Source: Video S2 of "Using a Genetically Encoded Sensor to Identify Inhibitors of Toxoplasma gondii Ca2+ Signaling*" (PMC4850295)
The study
The authors use genetically encoded calcium indicators in the parasite Toxoplasma gondii to study how its cytosolic calcium is controlled, and to screen kinase-inhibitor-type compounds for ones that alter calcium signalling.

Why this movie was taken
It records the response of living parasites inside host cells to zaprinast, a phosphodiesterase inhibitor, for comparison with another compound filmed separately. The parasites (strain RH) express the calcium sensor GCaMP6f, shown in grey: brighter means higher cytosolic calcium. The host cell monolayer (human foreskin fibroblasts in the paper's culture methods) carries no label of its own. There is a single panel. The label in the first frame reads RH/GCaMP6f + 100 µM zaprinast. A clock in seconds is printed in later frames and reads 640 sec in the last one; the related methods give one image every 10 s. Scale bar 50 µm.

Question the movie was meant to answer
Does the calcium signal of individual parasites change after zaprinast, when and how uniformly, and does anything change in the parasites' position or behaviour?

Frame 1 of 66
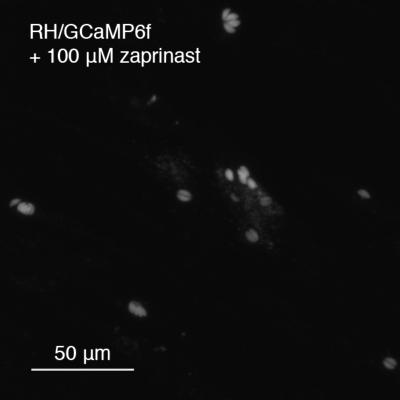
Toxoplasma tachyzoites are sitting in small groups inside unlabelled fibroblasts, each group presumably enclosed in its own parasitophorous vacuole, with cytosolic calcium apparently near rest. Their GCaMP6f signal is modest and fairly even along each cell, and the parasites lie tightly packed. Tachyzoites multiply by endodyogeny, building two daughters inside each mother, which fits the side-by-side pairs and the larger rosette-like cluster; most vacuoles here hold only a few parasites, so the infection is probably young.

A resting parasite keeps cytosolic calcium low by pumping it into the ER and other stores or out of the cell. From other work, zaprinast blocks parasite phosphodiesterases, so cGMP builds up and activates protein kinase G, which promotes phosphoinositide signalling and calcium release. Calcium-dependent kinases then drive microneme secretion, including a perforin-like protein that permeabilises the vacuole, and actin-myosin gliding, which carries the parasite out. The experiment tests whether this chain runs here, and how synchronously.

Parasites in the central group differ in brightness, but expression or focal depth could explain that as well as calcium. The faint granular haze around them is probably host-cell autofluorescence. The label names the drug, but this frame alone shows no response and does not establish when it was added.

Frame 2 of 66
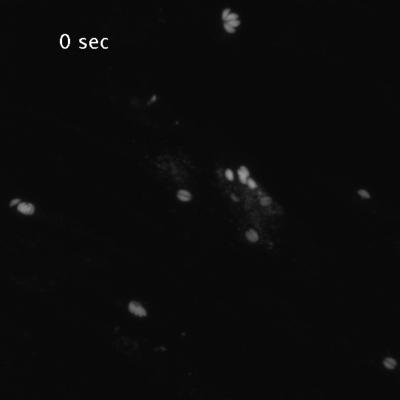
The parasites are at rest as the clock reads 0 s. This is the same image as the opening labelled one, used there as a title, so it cannot show whether calcium or position is stable over time. With images 10 s apart and the last at 640 s, it is the first timed image.

What this frame does give is a starting level and place for each parasite, from the side-by-side pairs to the rosette. Because resting GCaMP6f brightness already differs between vacuoles, a later response should be judged against each cell's own start. If zaprinast is already present, cGMP may be building up without yet having triggered calcium release, but the clock alone does not say whether zero marks drug addition or simply the start of recording.

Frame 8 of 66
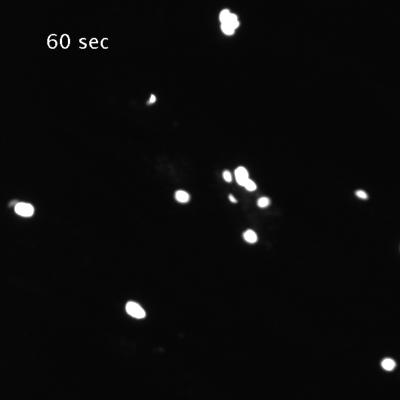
Almost every parasite has now released calcium into its cytosol, each in an abrupt jump after a quiet lag. Until 30 s no parasite brightened; resting GCaMP6f only drifted down by about a tenth, as bleaching would do. A small isolated parasite fired by 40 s, several central parasites and part of the left-hand vacuole by 50 s, and nearly all the rest, including the rosette, by 60 s. The exception is the small parasite beside the left-hand vacuole, still dim.

The lag followed by a steep rise, within one 10 s interval in most vacuoles, suggests cGMP building to a threshold, after which protein kinase G probably drives store release, though drug mixing could add to the delay. Widely separated vacuoles fire in scattered order, which argues against a wave passing between them. At 50 s one side of the left-hand vacuole was already saturated while the other was at rest, and the lower-left one had begun to brighten on one side, so even vacuole-mates need not start together.

The parasites have not left their vacuoles, so calcium rises before any visible egress. Display saturation hides individual outlines and peak heights. The surrounding haze faded steadily instead of brightening, supporting host autofluorescence.

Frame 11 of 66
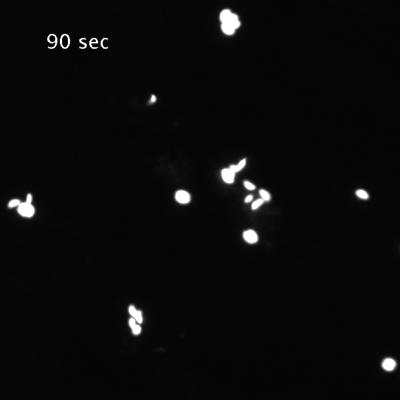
Egress has begun: tachyzoites in some vacuoles have turned the calcium rise into movement. All vacuoles hold still through 70 s. By 80 s one parasite pushes out of the lower-left cluster and the central group stretches into a chain. By 90 s the lower-left mass has loosened into about four parasites, several central ones have scattered, and one projects from the left-hand vacuole. Movement therefore follows the calcium jump by roughly 20-40 s, time in which microneme secretion and vacuole permeabilisation probably occur. Shifts of about a body length within 10 s suggest active gliding rather than passive spilling, though the unlabelled membranes hide whether they have also left the host cell.

The late responder beside the left-hand vacuole brightened gradually from 70 s and is now bright, so it was delayed, not unresponsive. The rosette and several other vacuoles stay bright but intact, so high calcium has not yet been enough to start egress there. GCaMP6f remains saturated in moving parasites, hiding any oscillations.

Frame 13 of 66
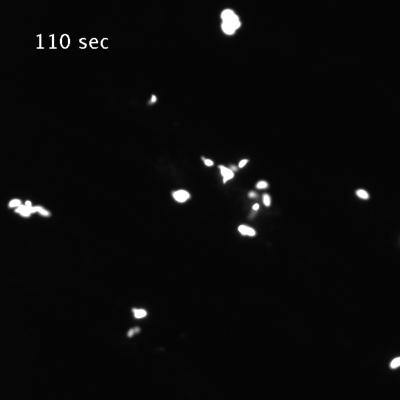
Egress is spreading to vacuoles that were bright but still compact, so in these the calcium rise preceded movement by several tens of seconds. The lower-left vacuole splits: by 100 s two of its roughly four parasites have moved clear as a pair, leaving two behind, so its enclosure no longer holds them together. The upper central cluster sends out a second parasite by 100 s, on the side opposite the first, and by 110 s it is about a body length clear. The left-hand vacuole stays bunched until 100 s, then opens into a chain within one interval. The lower central pair distorts and elongates, the lower-right vacuole elongates and shifts outward, and the pair left of the central group only begins to stretch. Vacuole-mates leaving in different directions fit self-propelled gliding under each parasite's own control.

Several parasites among the central scatter, and the pair that has just left the lower-left vacuole, have dimmed. Their soft outlines suggest movement out of focus, but falling cytosolic calcium could contribute. The rosette barely changes shape, and the isolated upper and far-right parasites stay put: strong GCaMP6f signal alone still does not predict when movement starts.

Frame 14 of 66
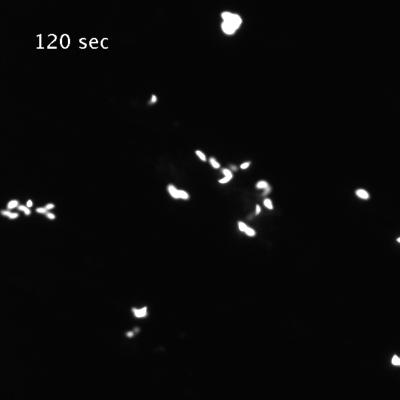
The left-hand vacuole has now broken up into at least seven separate bright bodies, three of them fanning out on its inner side. This supports self-propelled egress, and shows that this group held more parasites than its packed, saturated outline suggested; three rounds of division would give eight. Each separated body is still bright, so cytosolic calcium remains high during movement.

In the upper central cluster, a second parasite follows the first out along nearly the same line, perhaps through the same breach or along the same host-cell path. The leader advances less than a body length, while those left behind form a hooked shape, either a flexing tachyzoite or two overlapping. The pair to the left of the centre stretches and bends, as does the lower central pair. In the lower-left group, the two parasites that stayed behind change outline against each other, while the two that left remain dimmer nearby.

The rosette's outline shifts on one side, suggesting its parasites are starting to rearrange, but none has left. The isolated upper and far-right parasites stay bright and still.

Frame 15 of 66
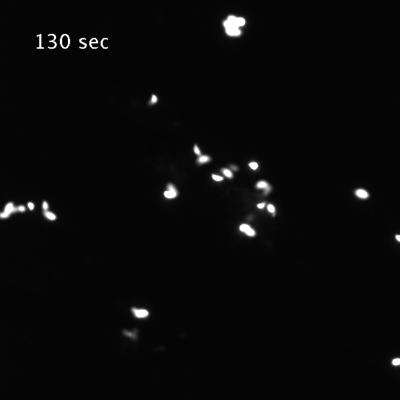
The upper central vacuole is still emptying one parasite at a time. Its hooked shape has resolved into two separate tachyzoites, so overlap is now the better reading than one flexing cell. The second parasite to leave along the shared line has turned and nearly caught the leader, while the one that left on the opposite side has moved further away. Steps remain about a body length or less per 10 s, with frequent turning.

Other parasites move without leaving. The pair left of centre has folded from a stretched form into a compact curl, probably as one cell slides over the other, and the two still together in the lower-left group shift against each other. The rosette is now clearly lobed, so its parasites are rearranging, but all are still together.

The left-hand group shows fewer separate bodies, through overlap and because some have reached the edge of the field. The two parasites that left the lower-left vacuole have dimmed sharply, to about resting brightness, through defocus, falling calcium or both. Most other parasites, moving or still, keep a strong GCaMP6f signal.

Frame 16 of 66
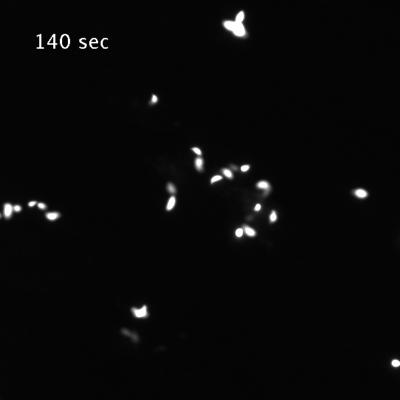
The rosette, which held together longest, is loosening about 80 s after its calcium jump: its lobes resolve into elongated tachyzoites pointing in different directions, one projecting outward. Their bases still touch, so none has yet left.

Smaller groups are coming apart. The pair left of centre separates end to end as a bright parasite slides out below a dimmer, softer partner. The lower central pair splits into two bodies, and the two parasites above it move apart. The two bright cells remaining in the lower-left group stay in contact, while the two that left earlier have become dim and soft.

Movement is not steadily outward: the parasite that left the upper central group on the opposite side has turned back toward it, while the two on the shared line mainly reorient. Such turning fits self-powered gliding, perhaps along host-cell obstacles. A parasite at the right margin has disappeared, probably by leaving the field. Most moving parasites keep strong GCaMP6f signal; the isolated upper one still stays put.

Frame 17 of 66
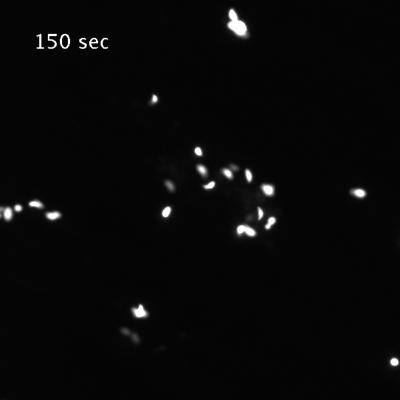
The freed tachyzoites keep gliding, mostly by reorienting and taking short steps rather than long runs. In the central scatter, touching neighbours draw apart and several cells turn, and two now show the curved crescent outline typical of a tachyzoite. The bright member of the pair left of centre has left a clear gap behind it while its dim partner stays nearly in place, so these parasites differ in motility as well as signal, though defocus could explain the dimness.

The rosette has not yet released a parasite: one lobe has drawn back into the mass and only one parasite still projects, in a new direction. This could be reversible probing, perhaps against a membrane not yet fully breached, or simply cells sliding over one another. The two bright cells in the lower-left group also shift against each other without parting, even though two vacuole-mates have already left, so contact alone does not show confinement. The lower central pair comes back together.

Moving cells remain bright, so calcium probably stays high; saturation would hide a partial fall. The isolated upper parasite is still bright and immobile.

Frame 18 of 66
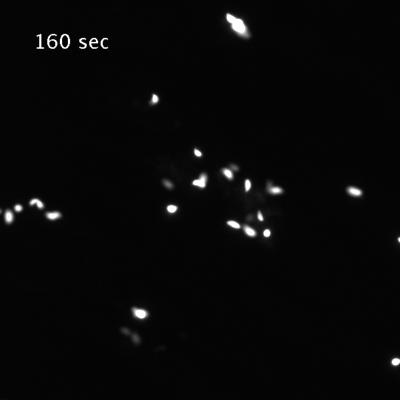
The lower central pair has now separated. One tachyzoite slides outward by roughly a body length and straightens into a slender cell, while its partner stays nearly in place, so vacuole-mates with similarly strong GCaMP6f signals still move independently. Just beside them, a two-lobed body has shifted and become a compact round spot, perhaps a parasite tipped end-on, as in the upright twirling known from other work (PMC3906025), or two cells overlapping.

Elsewhere in the central scatter, two parasites converge and touch, while the rounded body at its outer edge resolves into a bright cell and a dimmer partner. The rosette's projecting parasite swings to a new angle without leaving. The two bright lower-left cells pull into one compact outline, still in contact.

The two dim bodies below them, which left the same vacuole earlier, barely move. They are now dimmer than that vacuole was at rest, so falling calcium alone is unlikely to explain it; a settled position out of focus probably contributes. The isolated upper parasite is still bright and stationary.

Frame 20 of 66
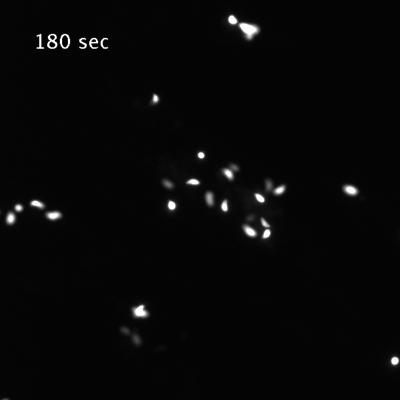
The rosette has now let a tachyzoite go, about two minutes after its calcium jump: the projecting parasite nearly detaches by 170 s and is clear by 180 s, while the remaining mass, still joined, reshapes and shifts the other way. Its repeated changes of direction thus ended in separation, probably through a vacuole breach, though the unlabelled membrane hides it. The two bright lower-left cells remain in contact.

Gliding also disperses the central scatter. The slender parasite from the lower central pair turns and travels about one and a half body lengths, at roughly 0.5 µm/s, leaving its partner in place. The two converged cells part; one stays bright and crescent-shaped, while the other moves off, dims and softens, which suggests a change of depth, though falling calcium is possible. The far-right parasite, fixed until about 140 s, has slid roughly 4 µm inward by 180 s, so it is not immobile.

The compact round spot lengthens into a single pointed cell, favouring an end-on tilt over overlap. On the left, two touching tachyzoites come into line, which makes a bent outline look straight. Most moving cells remain brightly labelled by GCaMP6f, so calcium probably remains elevated.

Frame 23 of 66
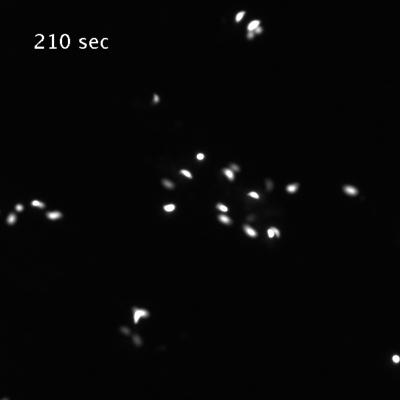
The response is now splitting: some tachyzoites keep gliding while others stay still or begin to lose signal. The rosette opens further by 200 s, when its remaining mass resolves into one bright parasite and two dimmer partners, while the escapee turns and shifts slightly outward.

In the central scatter, the parasite that had dimmed and softened now travels over a body length and regains brightness and sharpness, supporting a change of depth, though renewed calcium release could contribute. One neighbour rotates from rounded through upright to sideways almost in place, as in twirling or tight circular gliding. In the lower-left pair, one cell swings outward by 210 s while its end stays against the other.

The isolated upper parasite, after a brief dip and recovery by 190 s, dims by about a third at 200-210 s without moving or changing outline, while nearby cells stay in focus. Falling cytosolic calcium is therefore likely, probably as pumps refill stores or export it, though a small tilt remains possible. The left-hand group hardly moves despite largely strong GCaMP6f signal, so high calcium alone does not sustain gliding.

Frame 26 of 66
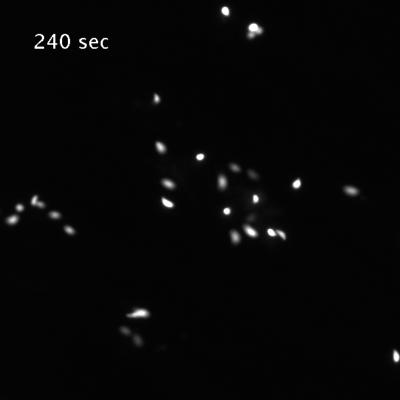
Gliding has resumed in a quiet group while calcium begins to diverge among parasites that stay put. In the left-hand group, one bright body resolves by 230 s into two dimmer tachyzoites, and one slides away by about a body length, so brightness there partly reflected overlap. The earlier stillness was a pause.

In the central scatter, one tachyzoite makes the most sustained run here, over two body lengths (about 17 µm) in 30 s with only a modest change of course. Its 0.6 µm/s matches mean speeds reported for tachyzoites in a three-dimensional gel (PMC3906025). Another rounds up almost in place for about 20 s, then tips back into a crescent, fitting upright twirling. A dim parasite also travels over a body length, so weak GCaMP6f signal does not mean immobility.

The far-right parasite dims without shifting, suggesting falling cytosolic calcium, though defocus remains possible. The isolated upper parasite is bright again by 220 s and eases by 240 s, all in place, so its earlier dimming was not a lasting decline. The dim, stationary partner left of centre brightens by more than half, perhaps as its calcium rises again. In the lower-left pair one cell keeps swinging against the other.

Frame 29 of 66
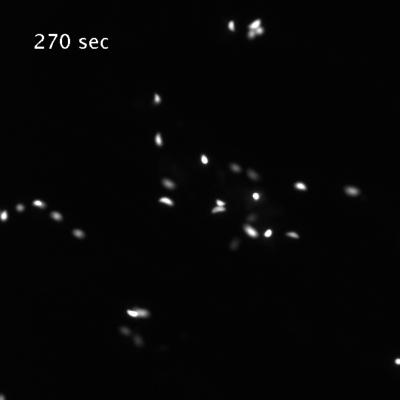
About four minutes in, the motile tachyzoites are mostly turning on the spot, while a fixed set no longer moves. The lower parasite of the pair left of centre goes from a crescent to an upright round spot by 260 s and lies flat again by 270 s, and one right of centre also stands up and tips over. This fits twirling, powered by the same actin-myosin motor as gliding. Both look brightest or most compact when upright, so tilt as well as calcium shapes GCaMP6f brightness.

Gliding continues in places: a dim crescent slides about a body length from its bright partner, two central parasites converge, and the rosette's escapee turns back. In the lower-left pair, a bright parasite now stands out against a dimmer, stationary one, so the pair's changing outline is one cell moving across its partner.

A lower central parasite that had been gliding fades, softens and stops while its neighbour stays bright; defocus or falling calcium could explain this. Several other dim parasites remain still, although the lower-left ones had moved out of their vacuole earlier, so these have stopped rather than never started.

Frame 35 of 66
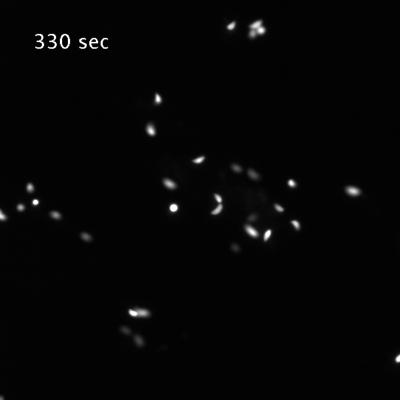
More than four minutes after the calcium jump, GCaMP6f shows that cytosolic calcium is probably still being raised again in at least one parasite. The far-right tachyzoite, dim at 270-280 s, brightens by about 40% in one interval at 290 s and stays bright without moving or sharpening. A second release or calcium entry therefore fits better than refocusing, and its earlier dimming was not a final decline. The isolated upper parasite also flickers in place, which could reflect oscillations too fast for 10 s sampling.

Motility remains local. The central upright parasite tips over and glides about two body lengths within a minute, while the lower one of the pair left of centre turns and stands upright again. The touching central pair pivots without separating. The lower-left bright cell swings outward at 300 s and returns by 320 s beside its still partner, as an attached cell would. In the left-hand group, another bright body resolves into two by 310 s, and they move apart. Several dim parasites remain motionless.

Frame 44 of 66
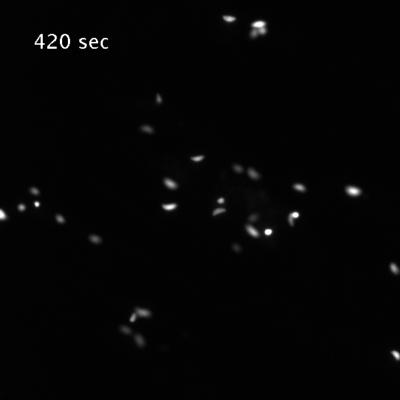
Nearly six minutes after the calcium jump, the parasites still power motility, but mostly spend it turning around one spot. The upright parasite left of centre tips flat by 350 s and then rocks in place. Another beside a stationary partner in the lower central group shortens and stands upright by 420 s, as does one of two that met right of centre. The lower-left bright cell pivots through a wide angle yet still touches its partner, as if tethered by one end. Longer gliding has not stopped: a tachyzoite enters from the right margin by about 370-390 s, then pauses.

The isolated upper parasite dims at 360 s, recovers at 370 s, dims by 390 s, brightens at 410 s and dims again, without shifting. Its neighbours do not follow, so parasite-specific calcium oscillations are plausible, though rocking could contribute. The bright parasite below it fades while rotating, perhaps from falling calcium or defocus. The far-right parasite keeps a strong, steady GCaMP6f signal while immobile, so sustained calcium and motility remain uncoupled there.

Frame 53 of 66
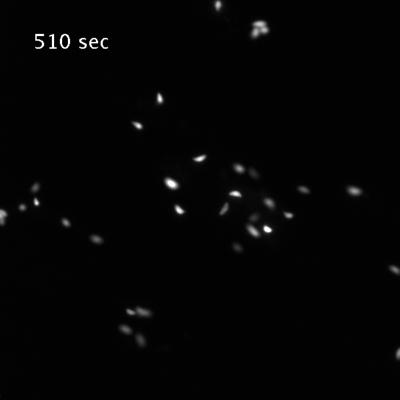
At more than seven minutes after the first jump, individual tachyzoites are still raising and lowering GCaMP6f signal on their own schedules. The clearest case is a dim, stationary parasite at the lower edge of the central scatter: flat for three minutes, it brightens more than threefold between 450 and 460 s, then decays over about 40 s with no change of outline. A fast rise and slower decay in place fits calcium release or entry followed by pump recovery. The isolated upper parasite is bright at 430 s, dim at 470 s, higher at 480 s, low at 490 s and high again at 510 s, all in place. The large parasite left of centre, dimmer and still for minutes, climbs from 470 s to saturation by 510 s without moving. In a motionless central pair, one parasite brightens while its neighbour dims, so a field-wide focus shift cannot explain both.

Motility persists too. The pair right of centre separates by 470 s, and one partner glides nearly two body lengths by 510 s; the rosette's escapee heads further outward. The faded parasite below the isolated one stands upright and bright from 450 to 490 s, then tips over and shifts by only 2-3 µm, so tilt explains part of its brightness. The lower-left cell still pivots against its partner.

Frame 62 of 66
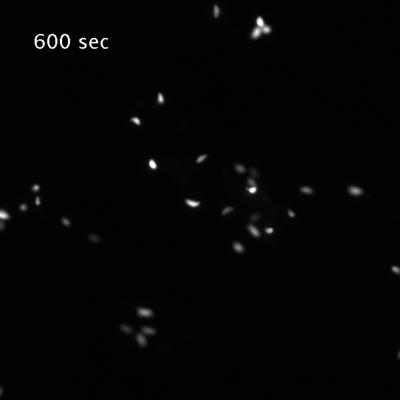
Nine minutes after the calcium jump, single parasites still pulse calcium independently, most convincingly in cells that do not move. The dim tachyzoite at the lower edge of the central scatter brightens about threefold again at 550 s, fades by 570 s and rises once more by 590 s, with no change in position or outline. The far-right parasite, fading until 560 s, doubles in one interval at 570 s and falls back by 590 s. One of the two dim, still lower-left parasites also doubles by 530 s and fades. Repeated release or entry, followed by pump recovery, is therefore likely. The isolated upper parasite is low from 530 to 580 s and recovers, whereas a still parasite between the left-hand and central groups mainly fades, as if clearing calcium, though bleaching or slow loss of focus is possible.

Calcium and motility link up in one cell: the large parasite left of centre, still for minutes, holds a saturated signal from about 510 s, then at 560-580 s glides about two body lengths and tips more upright. Renewed calcium may have restarted its motor, though one example cannot prove it. Two others converge, and one parasite in the rosette's remaining trio swings outward. The lower-left pivoting cell leaves its partner by 590 s and lies dimly beside two still neighbours, so any tether was temporary.

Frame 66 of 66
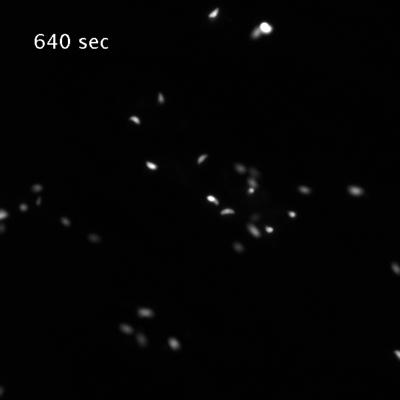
The parasites end the recording still motile and out of step in calcium, with no collective return to rest. In the lower-left group, a dim tachyzoite, the former pivoting cell, turns and glides about two body lengths away by 640 s; its GCaMP6f doubles during the last 20 s of the run. Of the still neighbours it leaves, one fades by half in place while another brightens by half. The pulsing cell below the central scatter fades again without moving, and the isolated upper parasite is dim from 610 s; both fit calcium recovery.

A bright central crescent advances just over a body length while its curved side flips to the opposite side, suggesting rotation about its long axis, as in helical gliding. Others twirl or rock in place, and the rosette's trio overlaps into one bright spot, so that brightness partly reflects stacking.

Zaprinast's near-synchronous calcium jump thus gave way to staggered egress and individual behaviour. Without an untreated control here, the timing supports but does not prove the drug as trigger.

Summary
Toxoplasma tachyzoites begin in compact intracellular groups, with no GCaMP6f rise through 30 s, only slight fading. Between 40 and 60 s almost all jump in brightness, in scattered order; one delayed cell brightens from 70 s. In other work, zaprinast blocks cGMP breakdown, which activates protein kinase G and releases stored calcium (PMC10653799), and a secreted perforin-like protein permeabilises the vacuole (PMC6294395). None of these molecular steps is visible here.

Movement starts at 80-90 s, and most groups break up by about 160 s. The lower-left vacuole splits by 100 s and the left-hand group opens at 110-120 s, whereas the rosette reshapes until one parasite separates at 170-180 s. Freed parasites glide in short runs, at up to about 0.6 µm/s, turn and stand upright as if twirling, and many stay near their starting point. From about 200 s, calcium signals diverge: some parasites fade, some pulse in place and others stay bright. At 640 s several are still motile, with no collective return to rest.

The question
Partly answered. Calcium clearly rises after a lag, in nearly every visible parasite within about 30 s (frames 5-9), so the onset is near-synchronous but not simultaneous. Egress-like movement follows from frame 10, staggered between groups: compare frames 1, 14 and 18, with the rosette releasing its first parasite by frame 20. Later signals and behaviour are individual (frames 35-66).

The paper's other movies help. In Video S1, a vacuole with a DsRed marker under the same zaprinast dose stays quiet to 55 s and jumps in calcium at 60-65 s. DsRed starts escaping at about 90 s, with a second calcium rise at 95 s, before parasites spread. A similar breach is therefore likely here. In Video S3, the same sensor strain under another compound, Enh1, shows no field-wide jump, so imaging alone probably does not cause one. With no untreated control and no confirmed time of drug addition, causation by zaprinast is supported, not proved. Saturation hides early peak heights and any oscillations; tilt, overlap, depth and bleaching complicate later brightness.

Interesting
First, calcium and motility are only loosely linked. The far-right parasite slides about 5 µm by 180 s, then stays put while mostly bright, and some dim cells glide. Yet the large parasite left of centre, still for minutes, climbs to saturation from 470 to 510 s and then glides about two body lengths at 560-580 s. Calcium may be necessary without being sufficient. I am confident of the observations, not the cause. A ratiometric sensor with secretion markers would test it.

Second, stationary parasites pulse on their own schedules. One below the central scatter rises about threefold at 460, 550 and 590 s, the first pulse decaying over about 40 s; the far-right cell doubles at 570 s, and the isolated upper one fluctuates throughout. Outlines do not change and neighbours do not follow, so cycles of release or entry and pump recovery are likely. Confidence is fairly high that these are calcium signals, lower for their source; removing extracellular calcium or blocking SERCA would distinguish these.

Third, several freed parasites become dim, soft and still, notably beside the lower-left group, where they fall below their vacuole's resting brightness, so defocus probably contributes. They are not all spent, since one of these later doubles in signal. Whether any has entered a new host cell cannot be told; surface antibody staining before and after permeabilisation, plus z-stacks, would test this.

